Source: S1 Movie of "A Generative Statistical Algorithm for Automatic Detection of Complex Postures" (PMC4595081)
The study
The authors write software that estimates the head, midline and body edges of the nematode Caenorhabditis elegans from a single image, and apply it to wild-type animals and mutants reported to coil. Mid to late L4 larvae were imaged at 10 frames per second in liquid-filled "artificial dirt" chambers (0.95 x 4 mm) with bacteria.

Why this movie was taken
To illustrate the algorithm running on an egl-30(gf) mutant. The printed labels ("Cropped input image", "Refined mid-line") suggest processing stages on one image, so changes may be computation, not worm movement. There is a single panel; blue text names the stage. In the last frame, yellow marks the midline and green the body edges. The caption instead gives a blue circle for head, magenta circle for tail, green midline and red edges, which does not match; it may partly describe another movie. In the paper's figures, detected head features are cyan, body features yellow and double-body features magenta. No clock or scale bar is visible in the two frames checked.

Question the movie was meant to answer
How does the algorithm process an image of a coiled worm, and where does it place the body?

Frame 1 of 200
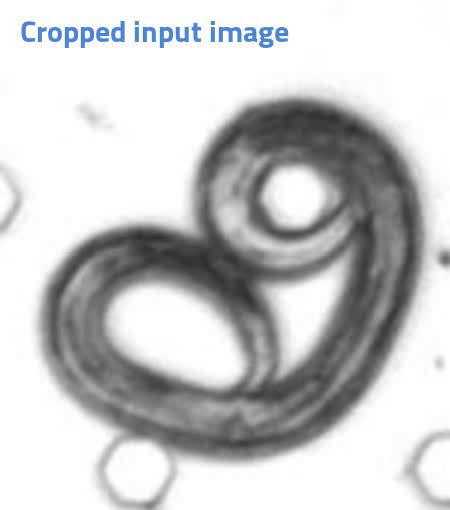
The animal is a C. elegans larva, a hydrostatic tube bent by body-wall muscle running along its dorsal and ventral sides. Normally, cholinergic motor neurons excite muscle on one side while GABAergic neurons relax the other, and alternating bends travel along the body. EGL-30 is the worm's only Gq alpha subunit. Other work shows that in cholinergic motor neurons it promotes acetylcholine release, through phospholipase C-beta and a RhoGEF pathway [PMC3280986], and that animals with activated EGL-30 are hyperactive and bend deeply enough to loop onto themselves [PMC5592925]. The gain-of-function mutant here therefore probably overdrives its muscles.

Here the worm is deeply coiled among the chamber's hexagonal posts. Traced end to end, the body curves the same way throughout, which suggests dominant shortening along one side rather than an alternating wave; I cannot tell whether that side is dorsal or ventral. The broad, pale end curling into the tight loop is probably the head, since the pharynx lacks the granules that darken the intestine. The end that narrows to meet the mid-body is probably the tail.

The unmarked input image sets the algorithm's problem: both ends meet other body regions, and the two loops press together, so the outline alone does not give the body's path. One frame cannot show whether this coil is held or passing.

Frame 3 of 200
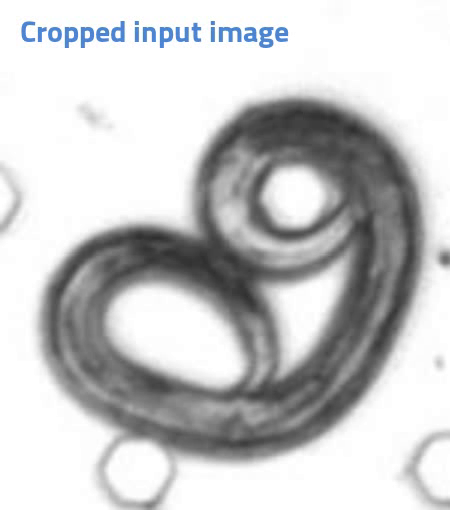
The worm shows no change in posture, and even its fine internal texture is the same, with the pale head tissue, the dark intestine and both contact points staying in place. Because the label still names the input image, this is most likely one exposure held on screen. The stillness is therefore not evidence of paralysis or sustained contraction.

The tight head loop does deserve a second look. Its clear centre has flattened, angular sides and is about as wide as the free posts nearby, so the head is probably wrapped around a post. This qualifies my earlier reading: muscle shortening along one side would still bend the head, but the post may set how tight that loop can get, so its curvature should not be credited to the egl-30 mutation alone. The larger tail-side loop encloses open liquid with no post visible inside, so that bend more likely reflects the worm's own muscle activity.

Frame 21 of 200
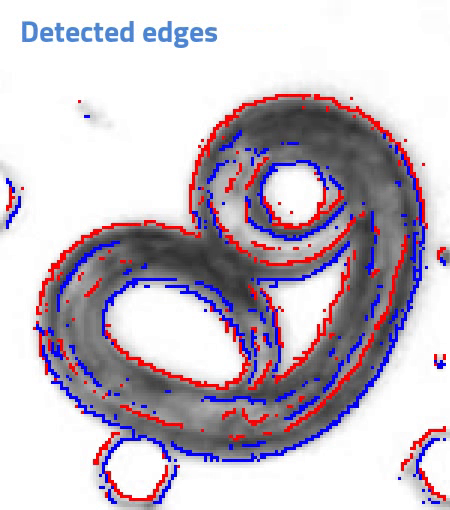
The worm has not changed posture: the head loop, tail-side loop and both contact points match the input, so this step is computation and says nothing about contraction.

The detected edges show which anatomy the software can use. Where cuticle meets clear liquid, the body wall gives a nearly continuous contour. Marks inside the body follow its own optical boundaries, probably where the granular intestine meets paler tissue, and the pale head gives its own internal marks. The two edge classes follow whether brightness falls or rises down the image, since one body side switches class as it bends. They therefore do not identify dorsal and ventral muscle.

Contact costs information. Where the head loop presses against the tail-side loop, two body walls merge into dark tissue and little edge survives. At the tail's contact with the mid-body, the wall is broken into short pieces. Posts and particles also produce edges, so worm identity and body order are still unresolved.

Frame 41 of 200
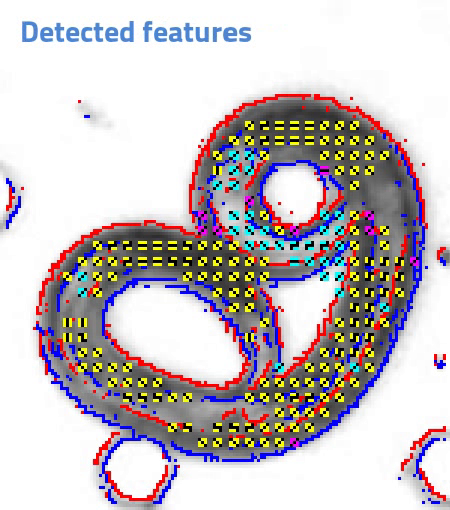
The worm still shows no change in posture, so this step is the software reading local anatomy. If the classes follow the paper's figures, head features concentrate in the pale tissue curling under the post to meet the mid-body, and extend back along that loop. This supports the earlier head assignment, probably because the pharynx lacks dark gut granules, although it relies on the same contrast I used. The narrow tail gets only sparse marks and no such cluster.

Body features fill much of the darker, probably intestine-bearing trunk. Their strokes roughly follow the body axis, running across the crests of the loops and turning at the far bend. Paler trunk patches leave gaps.

Local evidence still fails in places. Isolated head features fall on the trunk and in liquid beside the head. Double-body features mark a few contacts, but much of the dark junction between loops reads as ordinary body. Free posts and particles gain no features, which narrows the search to the worm, but body order remains unresolved.

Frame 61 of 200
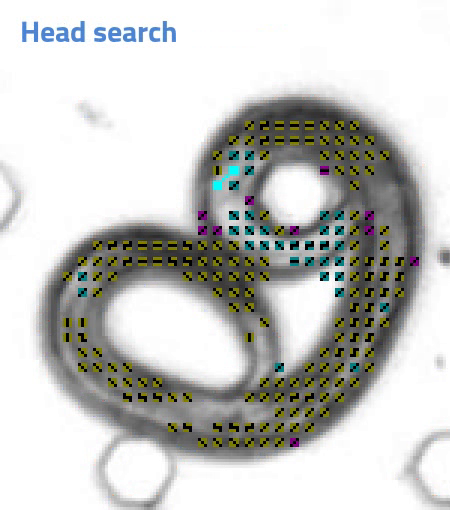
The worm holds the same posture, so the step to "Head search" is computation on the same coil. The software keeps the local evidence, dims it and lights one short link between two head features, presumably a candidate under test.

That link lies in pale tissue on the descending side of the head loop. By my tracing, the nose lies farther round, where the pale end passes under the post and meets the mid-body. The candidate therefore probably samples the posterior pharynx or the start of the intestine. It also crosses the body axis obliquely, so I read it as an early guess rather than a located head.

With the edges removed, the narrow tail also looks pale, so pallor alone cannot identify the head. The tail has only one isolated head feature beside it, while the loop around the post has many. That still favours my head assignment, but this link does not yet confirm it.

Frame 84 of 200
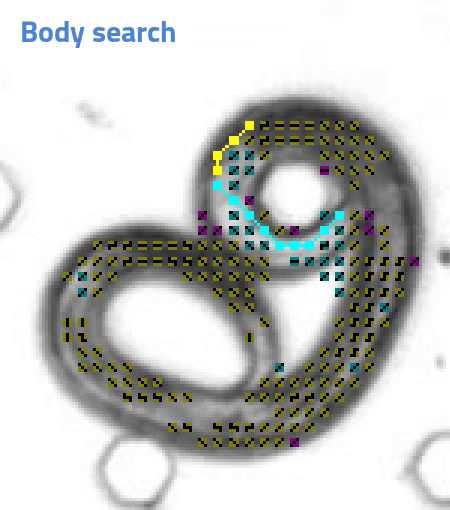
The worm still holds one posture, but the software now treats its anterior tissue as a connected head. It first lengthens the early link toward the trunk, then drops that route, keeps the same starting point and runs the other way through the pale tissue curling under the post. The chain grows until it reaches where that tissue meets the mid-body, the end I took for the nose. This supports the head assignment and shows the early link was a rejected trial.

"Body search" then adds body features from the opposite end of the chain, climbing toward the dark crest of the head loop. The reconstructed body thus passes from pale, probably pharyngeal tissue toward the granular intestine, as worm anatomy requires. Head features still flank the join, so it need not mark the pharynx–intestine boundary.

Continuity now helps: the path roughly follows the body axis and bridges a gap lacking features. The harder contacts along the trunk remain untested.

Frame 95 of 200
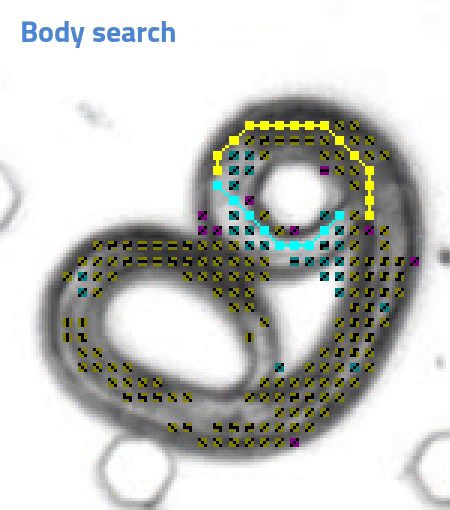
The worm still holds one posture, and the software has now rebuilt the rest of its head loop. The path runs from the pale, probably pharyngeal tissue over the dark crest, probably granular intestine, then turns down the trunk on the post's far side. It keeps near the middle of the body over the crest, as the axis of one continuous tube should.

Beyond the crest, the trunk pales and features run out, perhaps because gut granules thin there or the growing L4 gonad displaces the intestine; I cannot tell which. The search briefly tries a feature nearer the outer body wall, drops it, then bridges the gap to a double-body feature beside the presumed nose. That mark fits two touching bodies. The path lies only slightly toward the inner wall here, by about a tenth of a body width, so contact has pulled it little off-axis so far. It has not jumped onto the adjacent head, but it has not yet cleared this contact.

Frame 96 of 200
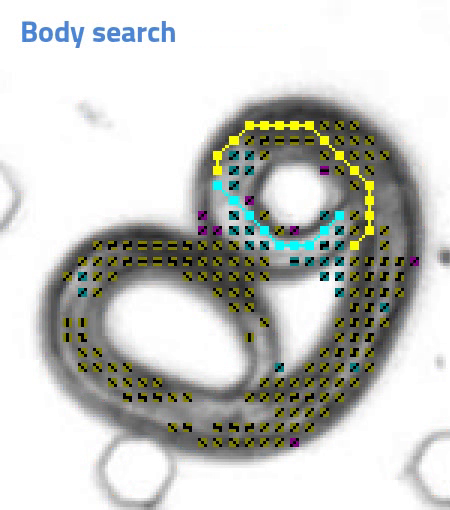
The worm's posture is unchanged; what changed is the software's reading of where its trunk axis runs. The path now leaves the dark crest of the head loop one feature earlier and cuts slightly closer to the post before rejoining the descending trunk. Placements already made over the crest, probably gut, are therefore still provisional.

At its far end the path takes in a second double-body mark beside the presumed nose, directly beyond the one it had reached. It then steps to a body feature on the nose side of the trunk, where head and trunk press together. An axis should stay about equally far from both body walls, but this new end hugs the trunk's inner side, about a third of a body width off the middle. Probably the blended walls at the contact are drawing it off-axis. Body features continue down the trunk just beyond, so it may yet recover, but the contact is not cleared.

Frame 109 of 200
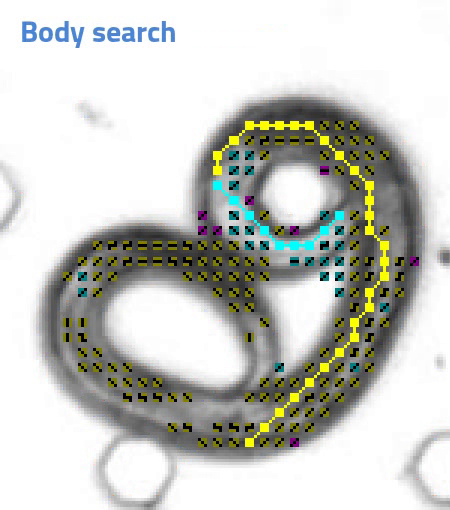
The worm's coil is unchanged, but the software has now separated the trunk from the head pressed against it. The search first takes a wrong turn: from the crowded contact it makes two steps onto head marks along the head's outer wall, as if the worm continued back under the post. It drops that branch at once, perhaps because the head offers no body-length chain of body features to follow. It then restarts nearer mid-trunk and descends with only small revisions, which fits one continuous tube. The off-axis pull I suspected at the contact was real, but temporary.

Farther down, the path follows the trunk around its lower bend, first nearer the inner wall, then cutting obliquely to the outer wall. A true body axis would not cross its own tube this way, so this stretch is still a rough placement. Its end now lies about level with the tail's contact with the mid-body, on the far side of the trunk. The path has not strayed into the tail, but the larger loop remains untraced.

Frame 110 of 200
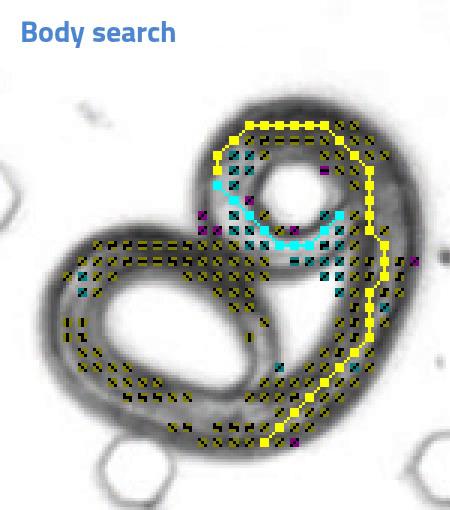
The worm's coil is unchanged, but the software swaps to a different route along the same trunk. Over the dark crest of the head loop, probably gut, the path turns down one feature later, which undoes the inward cut seen at frame 96. It now passes about a tenth of a body width outside the middle of the tube, roughly as far off as the earlier route lay inside it, so neither turn is clearly the better axis. Below the head contact it stays on the trunk's centre for longer and no longer drifts toward the inner wall, but it then lies nearer the outer wall through the lower bend.

Each displayed step of the search adds one point to the path. Here the roundabout route uses up more than the added point, so the path's end falls one feature farther back toward the head. The search is therefore comparing ways through trunk already covered, without gaining new body. The lower bend is still crossed obliquely, and the tail-side loop remains untraced.

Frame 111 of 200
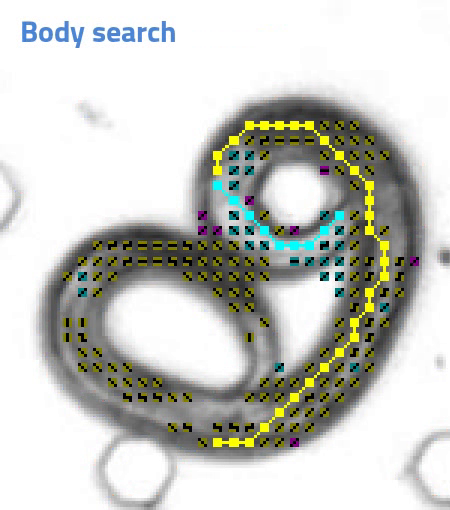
The software gains new trunk here while the worm holds the same coil. The path now runs along the lower bend and just past the level where the tail meets the mid-body, on the opposite side of the trunk. It does not jump into the tail, which suits one continuous tube.

Much of the gain comes from shortcuts: the path leaves the dark crest, probably gut, one feature earlier and moves inward sooner below the head contact. Frame 110's later turns are set aside again, which shows that the search is weighing alternative routes of nearly equal merit rather than refining one.

The new stretch runs along the body but lies near the outer wall, where an axis should not be. Features here are confined largely to that side, while the paler interior toward the tail contact gives almost none. Reduced gut-granule contrast or the L4 gonad could explain that pallor, but I cannot separate them. Most of the tail-side loop remains untraced.

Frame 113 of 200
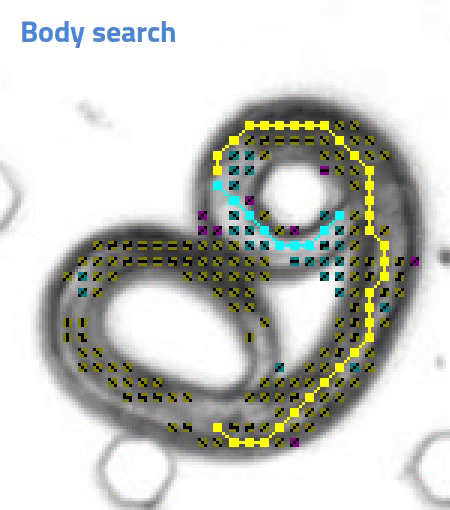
The worm holds the same coil, but the software now turns the end of its traced axis off the outer wall and back toward mid-trunk, opposite the tail contact. A tube of nearly even width should have its axis about there, so the drift seen at frame 111 looks correctable. The end first moves inward to a place with no body feature, apparently bridging pale tissue, then comes back to a nearby feature on the same row, so the gain toward the tail-side loop does not hold.

The later turns at the dark crest and below the head contact have also returned, so the search is still weighing both routes. They pass about as far outside mid-body at the crest as the shortcuts pass inside it, and at the lower bend they carry the path nearer the outer wall, so local features do not settle which is right. The path still crosses the trunk obliquely and briefly runs along the outer wall, probably because features remain sparse in the paler interior. Most of the tail-side loop is still untraced.

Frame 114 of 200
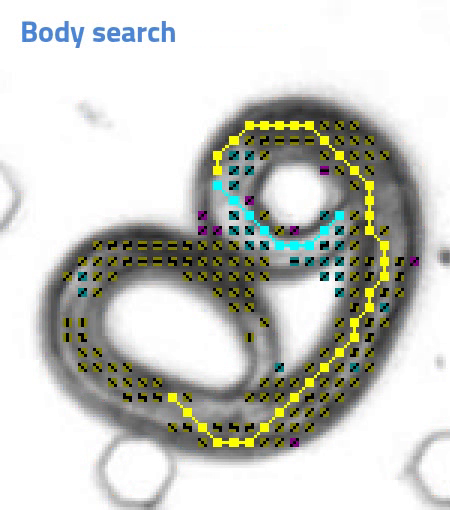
The software now carries its trace of the worm's axis past the tail contact and into the tail-side loop, while the coil itself stays the same. Beyond that contact the path leaves the outer wall, crosses pale tissue where no body features were detected, and picks them up again near the loop's inner wall. It stays in the trunk and does not enter the tail, as one continuous tube requires. The earlier turns at the dark crest and below the head contact are back, so shortcuts again supply most of the gain.

The inward move I said at frame 113 did not hold now goes farther, but swinging from outer to inner wall overshoots a true axis. The pale gap lies roughly halfway along the body by my tracing, where an L4 hermaphrodite's central gonad and vulva develop. That makes reduced gut contrast there more plausible, though sex and tissue are unconfirmed. The far bend remains untraced.

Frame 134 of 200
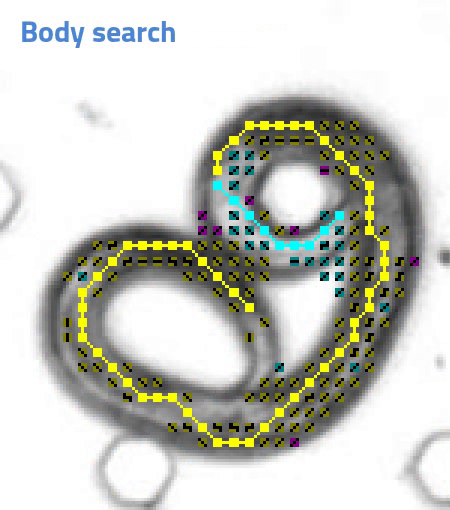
The software has now joined nearly the whole worm into one tube, though the coil itself is unchanged. The axis advances along the tail-side loop, rounds the far bend and crosses the dark trunk beneath the head loop, ending where the body starts to narrow toward the tail. This supports my original body order and bending in one direction throughout.

The path first follows the inner side of the far bend and of the dark trunk beyond it. Near the end it is moved outward as a whole, which brings it closer to mid-body just before the junction with the head. Granular posterior intestine, if that is the dark tissue, gives closely spaced features there that agree on body direction but leave open how far across the body the axis lies. In the same move the far bend takes in a site earlier marked as head, so continuity overrides a probable false head in pale tissue.

At the junction the path turns with the trunk instead of entering the head. I called the ordinary-body marks there a local failure at frame 41, but they helped carry the path through. The lower bend still swings between walls. The thin tail, with little granular contrast and few features, remains untraced.

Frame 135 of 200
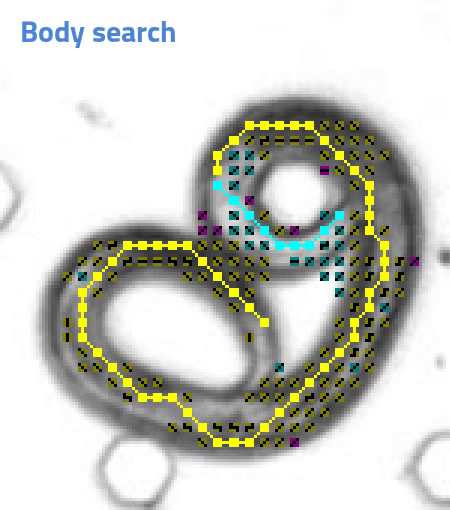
The worm's coil is unchanged, and the software extends its axis by one body feature into the narrowing tail. Everything headward of that step keeps its route, so this is new body gained without the shortcuts that paid for earlier advances. The new end is poorly centred, however: it lies about two-thirds of the way from the tail's middle to its outer wall, where the axis of a tapering tube should not be.

Evidence is now nearly exhausted. The only body feature left ahead sits on the other side, closer to the inner wall, with its stroke turned more nearly along the tail's next stretch. That fits the tail continuing to bend the same way as the rest of the coil, but the two features straddle the axis without marking it; the spacing between features is now a large fraction of the tail's width. Beyond them the thin, pale tail offers only a stray head mark beside its outer wall, probably because less granular gut fills the body there, and the intestine ends before the tail tip. The last stretch to the mid-body contact remains untraced.

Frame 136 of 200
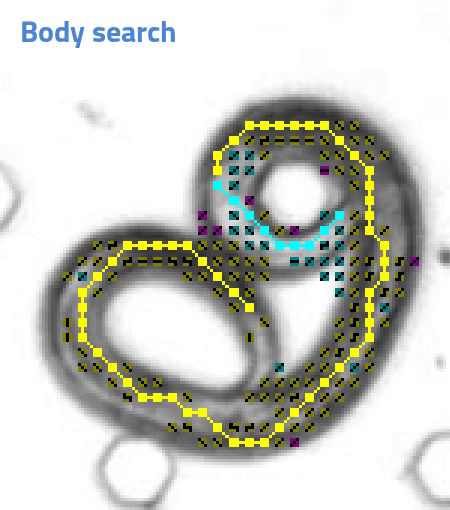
The worm holds the same coil, but the software gives up one step of tail for a longer route through the trunk, so the tail step of frame 135 was provisional. The axis leaves the dark crest, probably gut, one feature later, then stays farther out on the descending side before turning toward the lower bend. These are the later turns the search tried at frames 110 and 113. They move the path from slightly inside mid-body to slightly outside it at the crest and press it closer to the outer wall at the lower bend, so the body axis is not clearly better placed. Halfway along the body there is a small gain: the path briefly runs lengthwise through pale tissue with no features, rather than cutting straight across it.

The longer route adds two links and the tail loses one, so total path length still grew by the usual single point. Much of the remaining uncertainty therefore concerns how tightly the axis takes the bends, not body order. The lower bend still touches the outer side, and the tail's last stretch remains untraced.

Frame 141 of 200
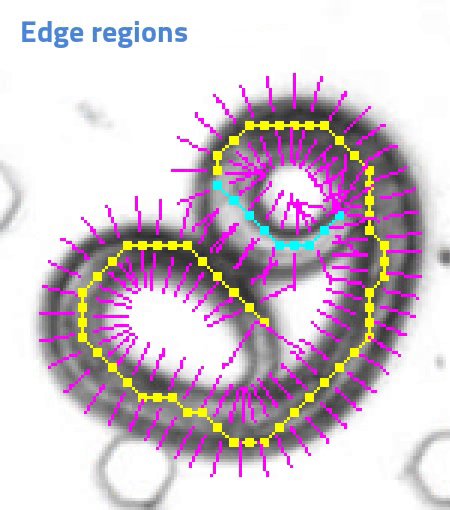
The worm holds the same coil, and the software at once regains the tail step it gave up, while keeping the longer trunk route. The axis then stays fixed, leaving the thin, pale tail uncovered down to its mid-body contact.

The "Edge regions" step turns that axis into a body with two walls. Short lines cross the body direction on both sides, probably marking where cuticle is expected given the worm's known width. They spread around the outer wall and crowd along the inner wall, as a bent tube's geometry requires. At the lower bend the paired lines sit farther inward than the displayed path, perhaps because they follow a smoothed axis nearer mid-trunk.

Tight bending still causes trouble: lines from the head reach into the clear post and tangle near the presumed nose. Where head and tail-side loop touch, their regions overlap, so either could pick up its neighbour's wall.

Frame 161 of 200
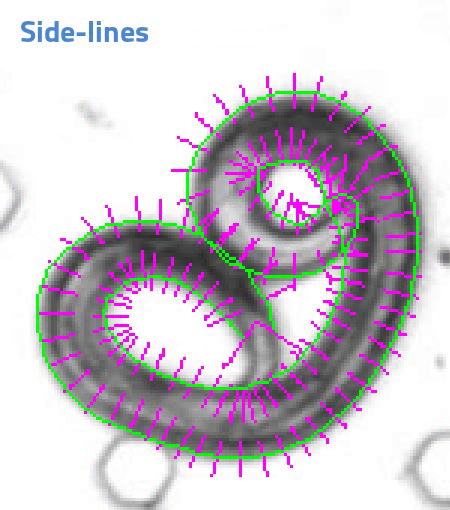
The worm holds the same coil, but it now has a two-sided body on it: the side-lines follow the cuticle boundary round the loops. The longer outer wall and shorter inner wall show the sustained one-way bend, consistent with shortening along the inner-side muscle, though the post may constrain the head. The lines stay smooth at the lower bend, so the earlier wall-to-wall swing of the path did not carry through.

At contacts, where body walls blend, continuity probably supplies what contrast cannot. The trunk's inner wall runs straight past the tail's touch, and head and tail-side loop keep nearly coincident, locally crossing lines, so the neighbour-wall error I feared at frame 141 looks limited. The rounded nose outline reaches across the trunk's inner wall; the head may lie partly over or under the trunk, or the end may be placed slightly too far.

The outline stops where the tail narrows, leaving its last pale stretch unclaimed.

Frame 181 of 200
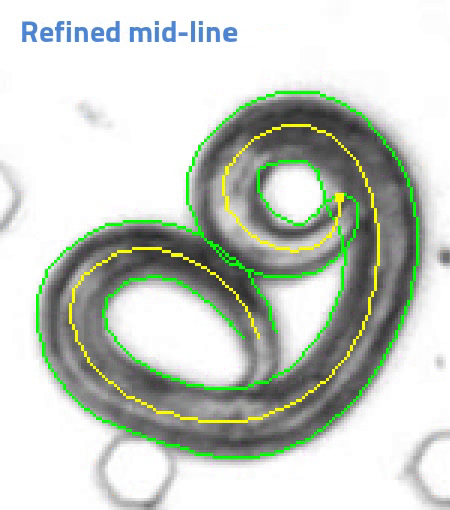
The worm holds the same coil, and the software now gives it a centred body axis, which fits a pressurised tube. The refined midline lies about halfway between the cuticle lines around both loops and through the lower bend, at most a little toward the inner wall on the bends. The earlier swing there is gone, which shows it came from uneven internal features, not from the worm's bending.

The posture is now readable: from head to tail the axis turns the same way at every point, about 680 degrees or nearly two full turns in all. It is tightest around the post, where nearly half of that turning occurs at a radius of about one body width; the far bend of the larger loop is half as gently curved again. This is consistent with sustained shortening along one side, probably exaggerated by *egl-30(gf)*, though one image without a wild-type comparison cannot show that.

The head marker sits at the pale end, agreeing with my assignment. The nose outline still overlaps the trunk, so its exact tip is uncertain. Midline and walls stop together before the tail's mid-body contact, leaving out the last thin, pale stretch of tail that can be seen and its final bend.

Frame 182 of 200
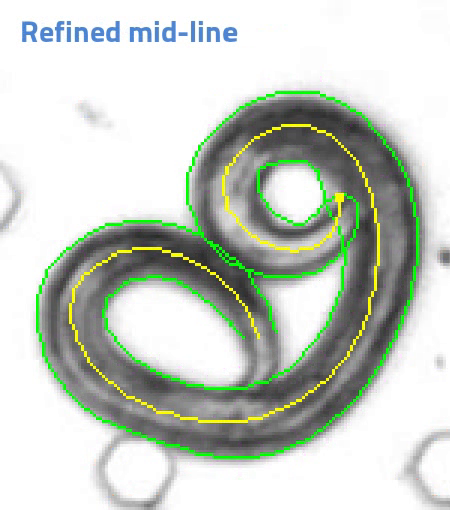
The worm and its reconstruction are both unchanged: midline, walls, head marker and tail endpoint all stay where they were. The software is probably holding its result on the same exposure, so this says nothing about how long the mutant's muscles keep the coil.

The held result does show why the tail is cut short. Both tail walls remain visible beyond the traced end, down to the mid-body contact, so cuticle contrast has not run out there. The dark interior, probably granular gut, fades just before the midline stops, which suggests that the trace ran short of internal body features and that the walls ended with it.

The tail also reaches the trunk without tapering to a point: at the contact it is still about half as wide as the mid-trunk. Its fine tip may therefore lie over or under the trunk, out of reach of any trace based on visible walls.

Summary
The subject is one *egl-30(gf)* larva, a pressurised tube bent by body-wall muscle. Other work shows that Gq signalling in cholinergic motor neurons raises acetylcholine release [PMC3280986] and that activated EGL-30 gives deep bends and self-looping [PMC5592925], so its muscles are probably overdriven. The posture never changes; all frames process one exposure, so frame numbers mark computation, not behaviour.

The software reads anatomy in stages. Edges appear by frame 21 and local features by frame 41: head marks gather in pale, probably pharyngeal tissue, and body marks in the darker, probably gut-filled trunk. A head chain is complete by frame 75. Body search (81–137) adds exactly one point per frame while switching between alternative routes: it leaves a two-step wrong turn along the head (97–98), trades early against late turns (109–114), rounds the tail-side loop, shifts that stretch toward mid-body (131–132) and enters the tail at 135, losing the step at 136 and regaining it at 137. Expected wall regions follow (141), then smooth walls (161) and a centred midline (181 on). The final axis bends one way through about 680 degrees, consistent with sustained shortening along one side.

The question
The movie answers clearly how the image is processed, and mostly answers where the body is placed. Local features propose head and trunk (frames 41–84), continuity orders them through contacts (84–137), and paired walls then centre the axis (141–182). The point-by-point path is only a rough axis, and its alternative routes are about equally well centred; centring comes from the walls. The head lies at the pale end around the post; the body runs over the dark crest, down the trunk, round the larger loop and into the narrowing tail.

Accuracy is only partly shown. The nose outline overlaps the trunk, and about 5% of the visible length is missed at the tail; a pale end beyond the tail marker is also left uncovered in many frames of S2 Movie. No independent tracing is shown. The caption's colours for head, tail, midline and edges match S2 Movie, not this one.

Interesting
1. The whole body bends one way. Excitation may favour one side, or alternation may be weakened, but a passing turn could look the same. In S2 Movie, from the same genotype, compact postures came and went, lasting about 1 to 7 s if every frame is one of the ten per second, between S-shaped postures with bends to both sides. That favours a passing extreme over a fixed coil, without a wild-type comparison. I am confident of the geometry, not of the cause. Calcium imaging of dorsal and ventral muscle during coiling, with wild-type controls, would test it.

2. The head loop encircles a post: the regular spacing of the neighbouring posts puts one exactly at its centre and none inside the larger loop. The post could limit curvature, or touch and proprioception could help hold the coil, but S2 Movie shows end loops nearly as tight (radius roughly 40–45 µm, against about 35 µm here) around no post, so a post is not needed to coil tightly. Comparing coil duration with and without posts, and in touch-defective *egl-30(gf)* animals, would test what the post adds.

3. The trunk is pale and nearly featureless a little past halfway along, with a small tent-shaped mark there in frame 1, its apex pointing inward and its arms opening to the outer, convex side. In early L4 the vulval lumen has a pointed dorsal apex [PMC4464634], so the mark may be the vulva, which would make the convex side ventral and this a dorsal coil. But it lies in line with the tail's contact and could instead be the tail tip crossing the trunk, so my confidence is low. Higher-resolution DIC or vulval reporters would settle it.

